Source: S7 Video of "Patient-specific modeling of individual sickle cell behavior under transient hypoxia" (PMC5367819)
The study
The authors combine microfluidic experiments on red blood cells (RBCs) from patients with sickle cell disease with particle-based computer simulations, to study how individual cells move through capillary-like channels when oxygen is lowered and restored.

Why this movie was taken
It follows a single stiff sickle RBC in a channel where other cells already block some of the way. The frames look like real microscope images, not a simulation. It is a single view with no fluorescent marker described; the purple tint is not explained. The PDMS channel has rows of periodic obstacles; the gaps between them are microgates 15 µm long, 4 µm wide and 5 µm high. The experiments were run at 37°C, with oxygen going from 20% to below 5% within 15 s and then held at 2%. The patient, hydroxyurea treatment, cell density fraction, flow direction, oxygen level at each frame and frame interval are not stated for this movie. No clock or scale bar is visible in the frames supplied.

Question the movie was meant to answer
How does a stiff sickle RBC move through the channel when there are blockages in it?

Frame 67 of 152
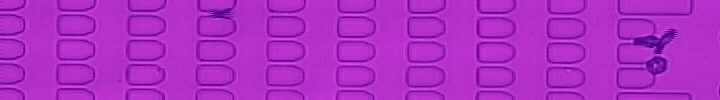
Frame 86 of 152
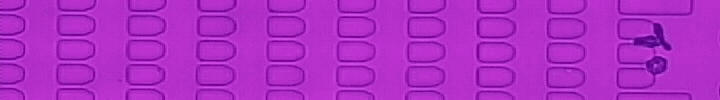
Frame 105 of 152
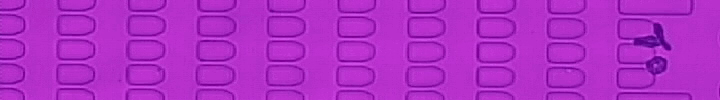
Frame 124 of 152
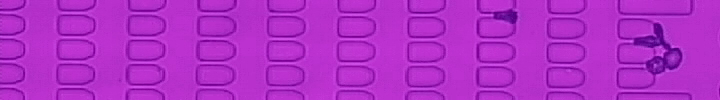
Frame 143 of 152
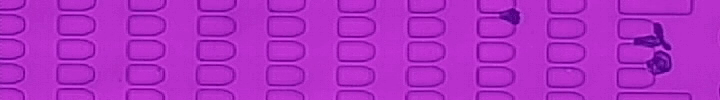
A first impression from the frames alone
The arrested slim cell is bent toward the oncoming flow, not draped around its support. Seen: from 70 on, the free end angles upstream, away from the lodged tip, so the concave side faces the incoming flow. Flow pressing a flexible bar onto a fulcrum should bend its free overhang downstream instead. In 67 the concave side also faces upstream. In 65, before rotation, the cell looks slightly arched with its hollow toward the rounder lodged cell, and the later see-saw would turn that same side upstream. The narrow point stays roughly one third from the original front in 67 and 70. Inference: the kink is probably an intrinsic crescent shape, or a set acquired during the collision, rather than bending under steady flow. This changes the earlier reading that the bend shows imperfect rigidity. Motion blur in 65-67 makes the early curvature uncertain, and overlap with the lodged tip could exaggerate the kink.

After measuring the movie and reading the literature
Trapped sickle cell was already curved before arrest
One slender sickle red cell that jams across a channel entrance looks bent toward the oncoming flow, and it already had a weaker curve of the same handedness before it touched anything, so resting on its support did not start the bend, although the curve grew during the collision.

Three tests this claim would need could not be made: the flow is never stopped, local flow at the cell is not visible, and no soft-rod simulation was run. Cause and stiffness therefore stay untested, and the evidence is one cell in one arrest.

Sickled red cells are often stiff crescents. The first reader noticed that a slim cell jammed across the entrance row bends the wrong way for something draped over a support: its free end points into the oncoming flow.

The pixels confirm that. With interlaced fields separated and the lodged cells subtracted, the arrested cell has a turn of 17-24 degrees with its hollow side upstream, in 20 of 20 measurements. On rows mostly clear of the lodged tip, the upper arm leans about 9 degrees and the free arm about 35. A straight bar pasted over the same tip reads -2.5 +/- 2.1 degrees, so overlap is not the source. The free end stays within about 0.1 pixel from frame 69 to 117.

The key frames are 64 and 65, before contact. All 8 measurements show the same cell-fixed sign, 9-14 degrees, against a straight-bar null of 1.0 +/- 2.8. The stated refutation, a straight outline before contact, fails. Resting on the lodged cell did not start the curve.

Evidence against a fully rigid cell must be set beside this. The apparent turn roughly doubles between frames 65 and 69. A roll could expose more of the curve: the unobscured rear narrows by about 15% with nearly unchanged optical density. That is weak, and true bending in the collision is not excluded. One later window, frames 127-130, reads 11.6 degrees before recovering, unexplained.

A second slender cell, in S3 Video, does not give a clean repeat. It turns a net 158 degrees between two arrests and bows in opposite directions at them, as a flipped crescent would. But in flight its bow is near zero and changes sign, which a rigid crescent lying in the image plane would not do.

The source paper calls its S7 cell stiff, describes crescent shapes and vertical blockage, and pictures a curved flipping cell in Fig 3b, without measuring bend; Figs 1, 2 and 4-6 do not show it either. Related work finds that irreversibly sickled cells keep their shape and sickled cells are about 14 times stiffer than healthy ones. What is left as new is small: the signed bend of one cell, already present before it was caught.

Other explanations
1. A pre-existing slight curve plus real extra bending or a set made in the collision. Not fully exclusive of the best explanation; about 35% that a substantial part of the doubling is real bending. For: rise during frames 66-69, shortening, and S3's changing bow. Against: roll or tilt gives the same pictures.
2. Steady flow bending as the origin (about 10%). Overhang draping has the wrong sign. Sagging of the span between post and tip has the right sign and could add to the curve; against it, the curve precedes support and the break lies near the tip, though break position is insecure. A passing round cell moves left and then down toward the lower lodged cell (frames 112-120), so flow reaches the region, but force on the free end is unknown.
3. Overlap, interlace or subtraction artefact (under 5%): straight-bar nulls and agreement of both fields speak against it.
4. Pre-contact arch is a projection of an asymmetric oval or bowl seen flat, unrelated to the later bend (about 15%). Its handedness agreeing by chance is 1 in 2; only one cell was counted.
5. Adhesion holding the shape: untestable here.

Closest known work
Nearest: PMC5367819 (opened), same movie. Same: stiff crescent or elongated cell, arrest beside a trapped cell. Left as new: only the signed bend of this one cell, before and after contact.
PMC9963977 (opened by keyword): most SS cells take crescent shapes on deoxygenation, irreversibly sickled cells keep the shape, sickled cells about 14 times stiffer than healthy ones; differs in studying slit retention and macrophages.
PMC11008125 (opened): 2D shape factors of single sickling cells in still fluid; no flow, collision or curvature sign.
PMC9926656 (abstract only): AFM stiffness of sickled cells; no flow.
Ten searches found no paper measuring the signed bend of a sickle cell lodged on another cell.

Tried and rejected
- Overlap as source of the kink: rejected with pasted straight bars.
- Interlace blur as source of early curvature: rejected, both fields agree.
- S3 as a clean repeat: withdrawn. Arrest signs fit, in-flight curvature does not. Two second-arrest fits (turn 29-36 deg, break 0.70-0.75) are unstable and the bow falls with time at some thresholds.
- Whole-cell narrowing from 10 to 7 px as evidence of roll: withdrawn, mostly overlap; the unobscured rear narrows only about 15%.
- Whole-cell optical density (about 156 to 119): confounded by overlap, replaced by the end-only measure in a check.
- Round cell at the free end as a stiffness test: tip-box centroid shifts about 1 px because that cell enters the box. Fitted turn is 21-22 deg in 119-125, 11.6 in 127-130 and 20.2 in 140-152; the dip is unexplained, perhaps the settling cell or cropped window.
- Flow stop or reversal: not available.

